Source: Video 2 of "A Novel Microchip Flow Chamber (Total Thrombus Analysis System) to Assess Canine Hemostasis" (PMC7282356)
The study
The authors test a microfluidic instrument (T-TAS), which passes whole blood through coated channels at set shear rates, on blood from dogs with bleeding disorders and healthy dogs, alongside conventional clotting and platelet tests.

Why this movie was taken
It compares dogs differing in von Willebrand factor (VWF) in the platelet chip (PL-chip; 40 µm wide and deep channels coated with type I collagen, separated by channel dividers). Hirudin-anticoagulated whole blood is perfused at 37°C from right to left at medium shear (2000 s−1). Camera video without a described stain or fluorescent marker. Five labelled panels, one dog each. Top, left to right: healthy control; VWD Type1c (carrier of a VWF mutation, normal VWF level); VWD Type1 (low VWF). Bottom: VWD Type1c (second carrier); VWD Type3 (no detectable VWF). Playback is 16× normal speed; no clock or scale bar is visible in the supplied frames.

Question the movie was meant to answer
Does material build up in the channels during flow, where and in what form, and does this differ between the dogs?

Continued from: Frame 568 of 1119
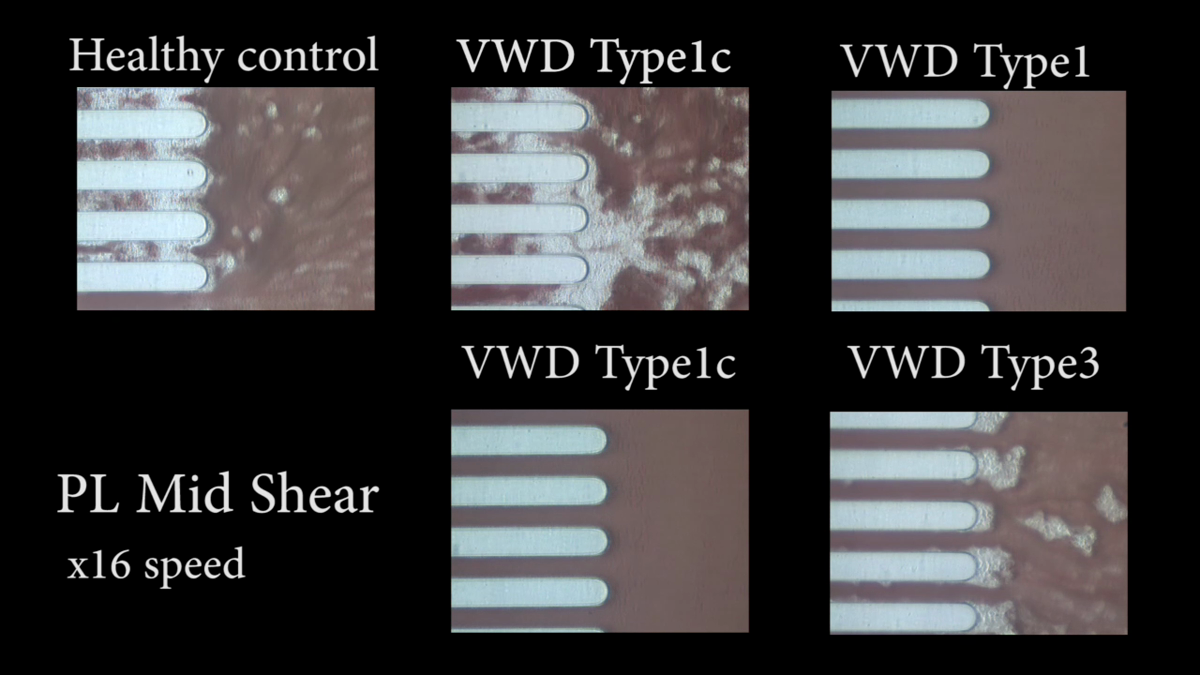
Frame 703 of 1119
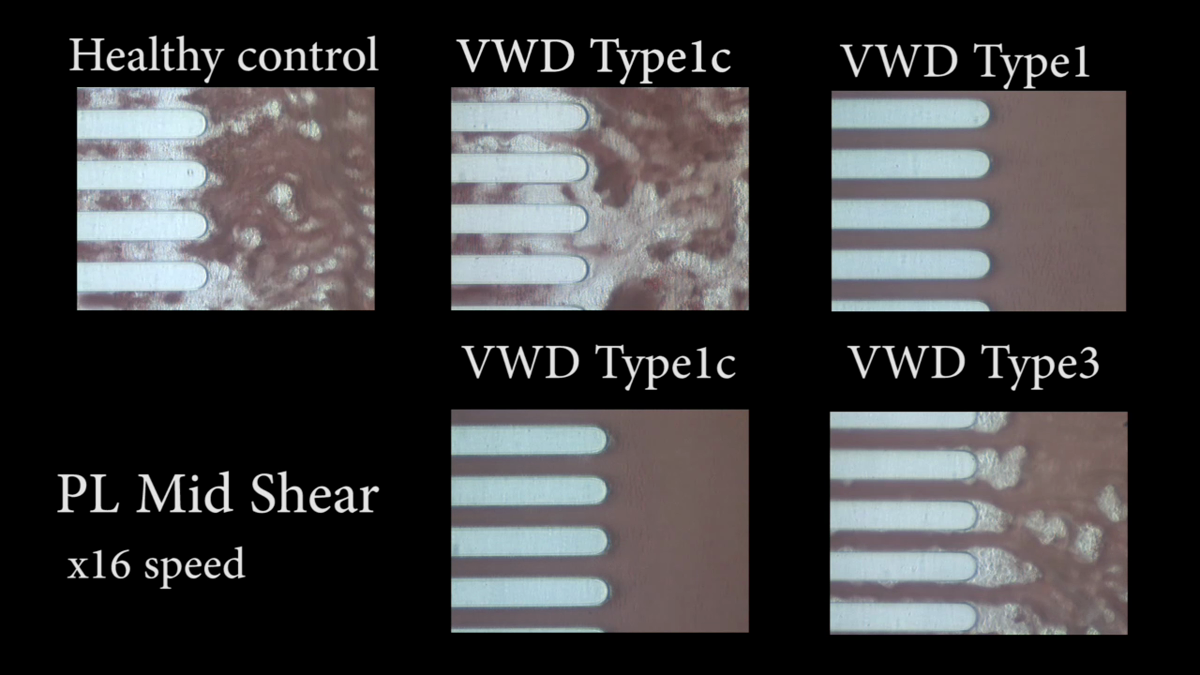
The first Type1c carrier's aggregates merge from separate spokes into a continuous mass across the lower channel mouths, enclosing rounded pockets of red cells, mostly in the first half of the interval. Early on, grainy, slow-looking blood in its upper inlet abruptly gives way to smooth streams, probably because a plug outside the view yields and flow resumes there. The mass also becomes smoother and clearer. αIIbβ3 bridging and platelet contraction could compact it, but in slowed blood, red cells clumping together and leaving clear plasma would look similar, so not all pale area need be platelets.

The healthy control's platelets follow the same course: inlet clumps enlarge and multiply, and pale material gathers again around the reopened lowest mouth, probably fed by the diverted flow.

The Type3 dog's platelets extend some tip deposits upstream, one tapering into a cone, while inlet clumps become rounder. Dark streams pass between them into channels that stay largely open, so flow is probably disturbed but not blocked. The second Type1c dog gains a first faint, persistent cap at its uppermost divider tip, probably early adhesion. The Type1 dog remains without visible aggregates.

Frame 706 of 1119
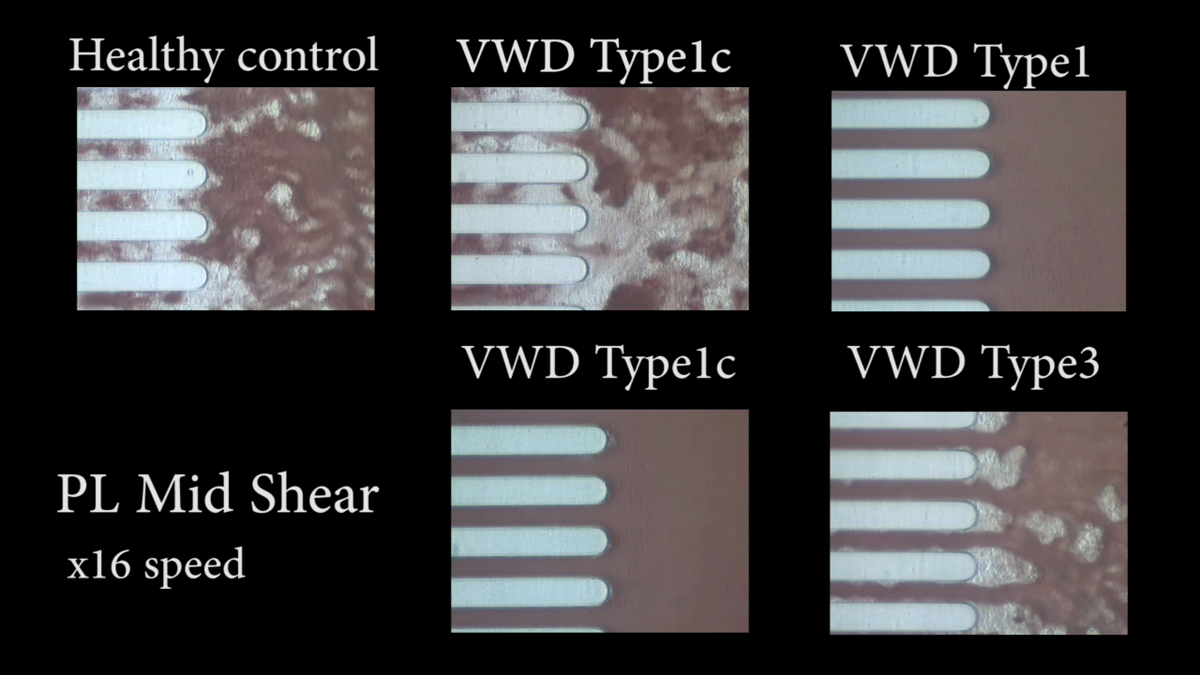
The healthy control's platelet aggregates hold their positions while blood keeps moving around them. The inlet clumps, the strand reaching upstream from the top divider tip and the pale material around the lowest mouth keep nearly the same outlines, while the dark streams between them shift slightly. Moving red cells beside stationary clumps mean the inlet is still perfused despite the plugged mouths. The clumps are therefore bound firmly enough to resist this flow, probably by αIIbβ3 bridges between platelets and by collagen underneath.

The first Type1c carrier's merged mass and its red-cell pockets also persist, with no plug lost. The Type3 dog's tip cones and inlet clumps stay anchored beside open channels. The second Type1c dog keeps the faint cap at its uppermost tip, and the Type1 dog still shows no aggregate. Only a second or two of perfusion has probably passed, so this stability shows adhesion holding but cannot show whether growth has stopped.

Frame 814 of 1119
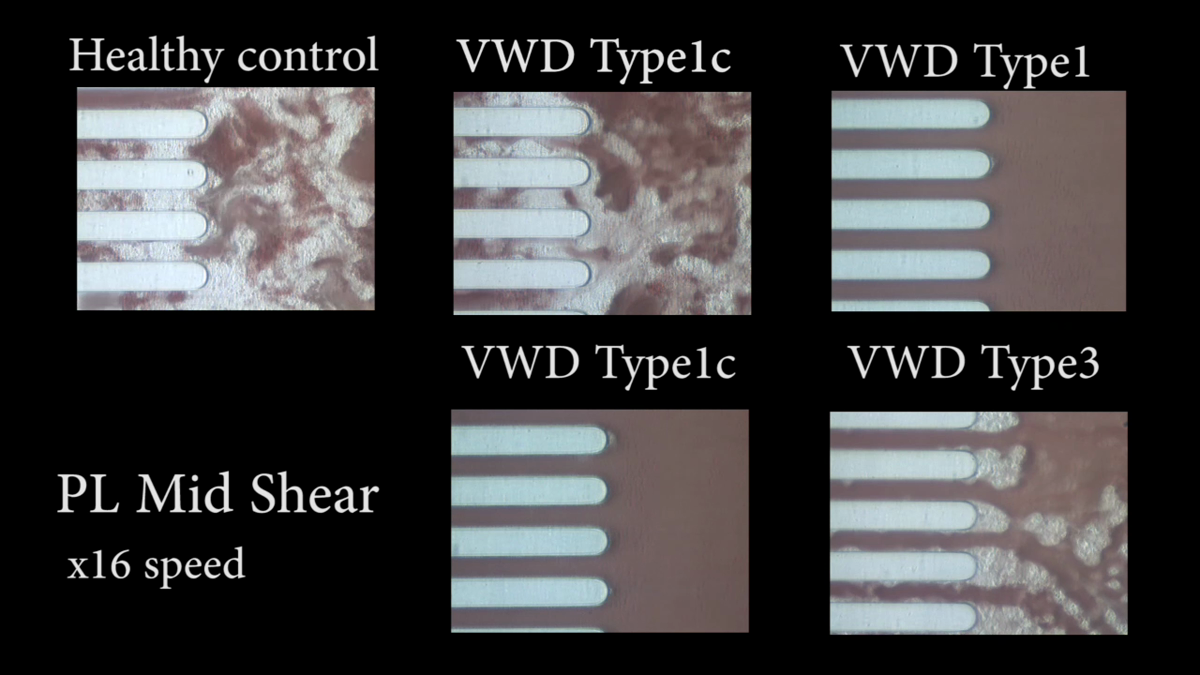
The healthy control's blood breaks through another plug, and its inlet clumps then join into a network. Early in the interval the pale material filling the uppermost visible channel disappears at once, leaving red cells, probably torn out as pressure rose upstream. Streams turn toward this opening, and the nearby strand at the top divider tip then loses its connection. Within about half a minute, pale area spreads from under a third to over two-thirds of the inlet, enclosing redder, grainier patches of cells. Platelet recruitment through αIIbβ3 probably contributes, but the speed and grain also suggest stagnating blood, with clumped red cells and clear plasma. Smooth streams persist near the mouths.

The first Type1c carrier's panel becomes a held image early in this interval, so it no longer reports on that dog's flow or growth.

The Type3 dog's lower tip deposit lengthens into a slanting upstream band, and pale rims narrow the lowest visible channel around a red-cell core, so its adhesion is no longer confined to slow-flow sites. The second Type1c dog's uppermost tip cap becomes clearer, and the Type1 dog gains a first faint cap at one tip. Both dogs' channels stay open.

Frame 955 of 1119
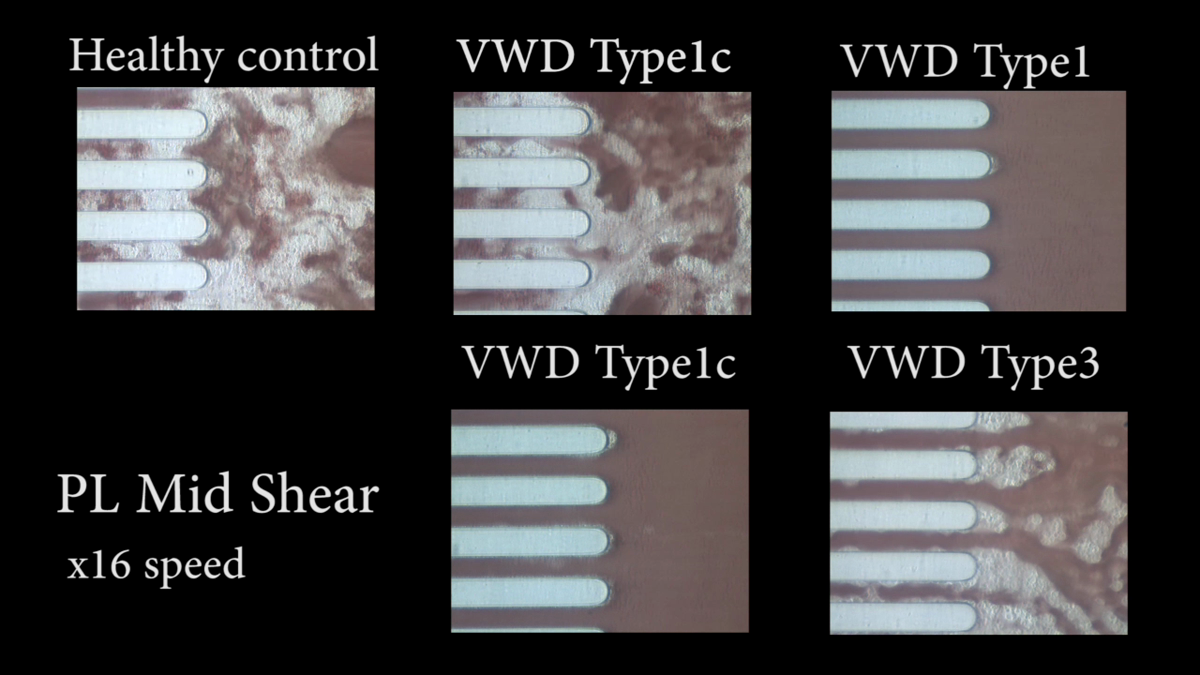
The healthy control's blood still streams past the channel mouths at the start of this interval, while a smooth pocket of blood widens farther up the inlet against the pale network. About a fifth of the way through, the control's panel becomes a held image, with one later change to another still in which the blood near the mouths looks grainier. That grain suggests slowing or stalled red cells, but the arrest itself is not filmed. The first Type1c carrier's panel is also a held image, so neither dog can show whether flow or growth continues.

The Type3 dog's platelets keep adding upstream. The second visible tip deposit lengthens and the lower slanting band broadens, while blood still fills most channels. Continued flow probably keeps supplying platelets.

The second Type1c dog's caps now spread to further divider tips, with pale rims beginning along one divider and a small speck anchored in the inlet. The Type1 dog's single cap slowly enlarges, and its channels stay open. These are probably early platelet deposits, though small lodged clumps are possible. Adhesion at stagnation points is therefore not specific to missing VWF, and the second carrier appears delayed rather than unable to adhere.

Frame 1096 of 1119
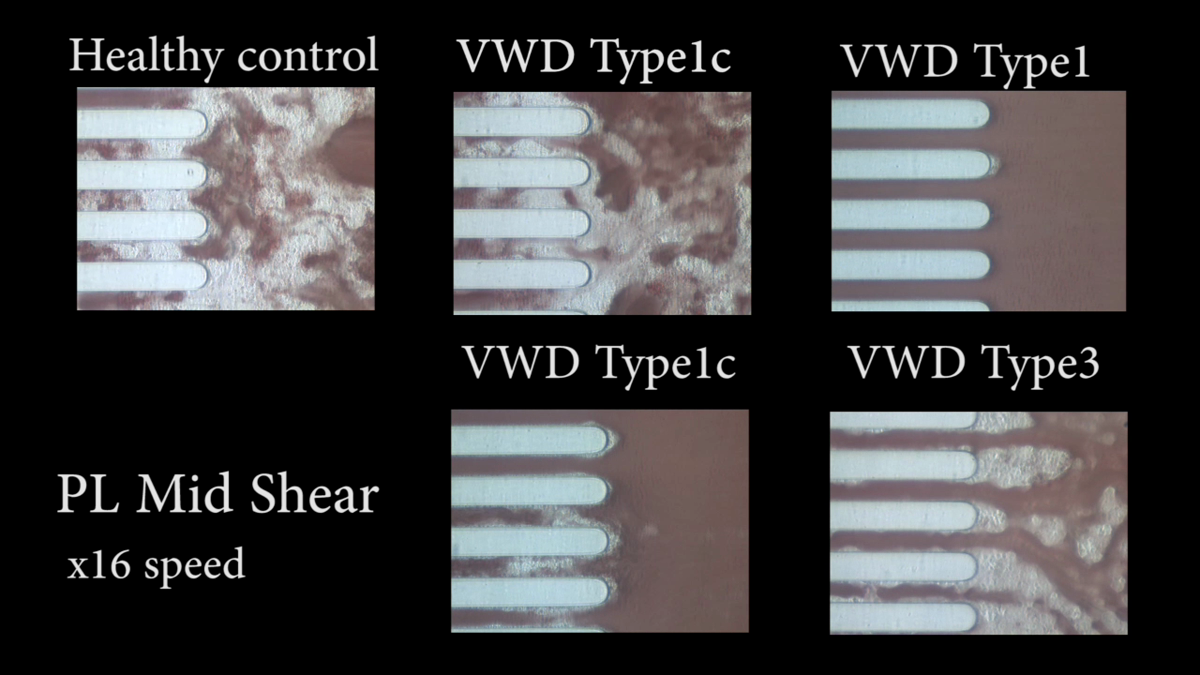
The second Type1c carrier's platelets now build channel aggregates, showing that they were delayed rather than unable to adhere. Pale rims first thicken along both flanks of one divider, slightly inside the mouths. They then grow quickly into rough deposits that displace red cells across much of the two adjoining channels, and pale material also gathers in the lowest visible channel, so that deposits cover over a quarter of the visible channel area. The tip caps enlarge too. This placement fits VWF-GPIb capture at higher wall shear, followed by ADP, thromboxane and αIIbβ3 recruitment. Fine dark streaks in the inlet nearby late on suggest flow beginning to divert around the obstruction.

The Type3 dog's second visible tip deposit instead fills out and extends upstream, with most channels still carrying blood, so its growth remains mainly upstream of the channels. The Type1 dog's cap enlarges and then levels off at one tip, with open channels, consistent with low VWF, though one dog cannot establish this.

The control and first Type1c carrier remain held images, so their unchanging pattern says nothing about whether flow has stopped.

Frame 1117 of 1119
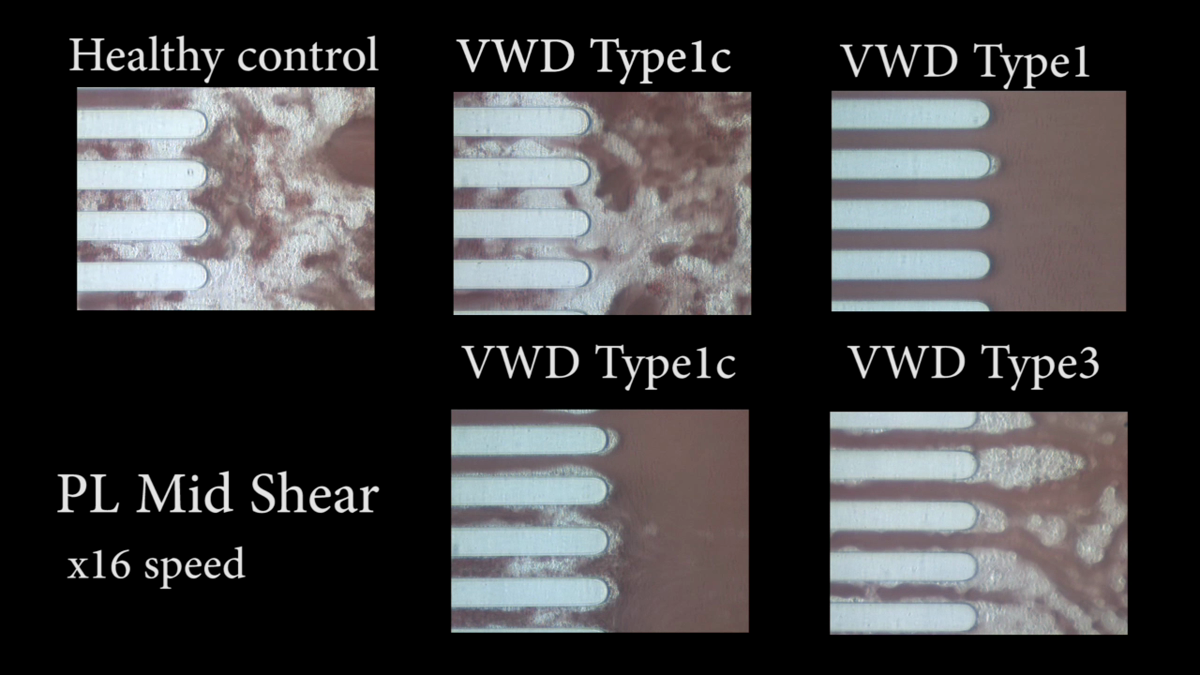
The second Type1c carrier's platelets spread their deposits to a neighbouring channel. A pale rim builds along the upper flank of the second visible divider, just inside the mouth, while the rough aggregates in the two channels below stay anchored, the lowest visible channel gains more, and a deposit appears at the panel's upper edge. Blood diverted from obstructed channels probably raises shear and platelet delivery next door, favouring VWF-GPIb capture; fine dark streaks near the affected mouths fit such rerouting. The uppermost tip cap becomes blunter, perhaps through flow trimming or contraction.

The Type3 dog's second visible tip deposit extends farther upstream and tapers, with red cells still filling most channels, so slow-flow, VWF-independent adhesion probably continues. The Type1 dog keeps one small cap and open channels.

The control and first Type1c carrier are still held images and add nothing new. Channel plugging is by now clear in all three dogs with normal VWF, but the two carriers' very different onsets show that VWF level alone does not set timing.

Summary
Platelets in flowing blood meet collagen. From other work, VWF lets GPIb capture them at high shear, then GPVI signalling, ADP, thromboxane and αIIbβ3 build aggregates; hirudin blocks thrombin. Times assume 30 frames per second, which makes the movie 10 minutes long, the usual span of this assay (PMC8597268). The Type3 dog has a divider-tip patch by frame 70 (about 40 s). The first Type1c carrier's platelets bridge its channel mouths by about frame 190 (1.7 min), and the control's by about 380 (3.4 min). Both lose plugs, blood diverts through the openings, and aggregates spread into the inlet. Their panels then become held images, the carrier's from frame 707 (6.3 min) and the control's from about 843 (7.5 min), so later stillness is not evidence that flow stopped. The Type3 dog's deposits keep growing upstream to the end, with most channels still carrying blood. Small tip caps begin in the second Type1c dog near frame 660 (5.9 min) and in the Type1 dog near 785 (7 min). Channel deposits follow in this carrier from about frame 1010 (9 min).

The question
Material clearly builds up, and its form differs between dogs. The control and first Type1c carrier fill channels, mouths and inlet before their recordings end. The second carrier forms channel deposits only late (about 1010–1117). The Type1 dog gains one small tip cap. The Type3 dog grows large divider-tip cones and inlet clumps, with late narrowing of a lower channel (from about 814). The movie therefore answers where, in what form and whether dogs differ. It answers only partly whether VWF explains this: there is one dog per panel, the carriers' onsets differ greatly, Type3 accumulates more than Type1, and deposit composition and synchronisation are unverified.

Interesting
1. The Type3 dog's deposits anchor at divider tips and extend upstream (70, 427, 1117), and its inlet clumps begin partly by abrupt arrival of a clump at an existing speck (near 253). Slow stagnation flow may allow GPVI and α2β1 to bind collagen without VWF. The same tip-anchored growth appears in the companion low-shear movie, so I am confident of the pattern, less of the mechanism. Test with labelled platelets, blockade of each receptor, added VWF and different tip shapes.

2. Two carriers with normal VWF differ by about seven minutes in channel onset. The companion low-shear movie keeps the same order (first carrier, control, second carrier, with the second carrier's channels filling near 3.7 min), which makes a single faulty chip less likely if these are the same dogs. VWF function, platelet reactivity, platelet count or haematocrit could set the delay. Test with repeat runs, VWF collagen-binding and multimer assays, and plasma exchange between the dogs.

3. Plugs detach and flow redirects to the opening, in the first carrier (near 241 and 309) and the control (near 553 and 737); inlet aggregates then grow along converging paths. Because the assay pumps blood at a constant rate (PMC8597268), blocked channels should raise pressure and concentrate flow in those left open. I am fairly sure of the sequence, moderately of the cause. Test with tracer beads, pressure recordings, and hirudin-free blood in which fibrin can stabilise plugs.

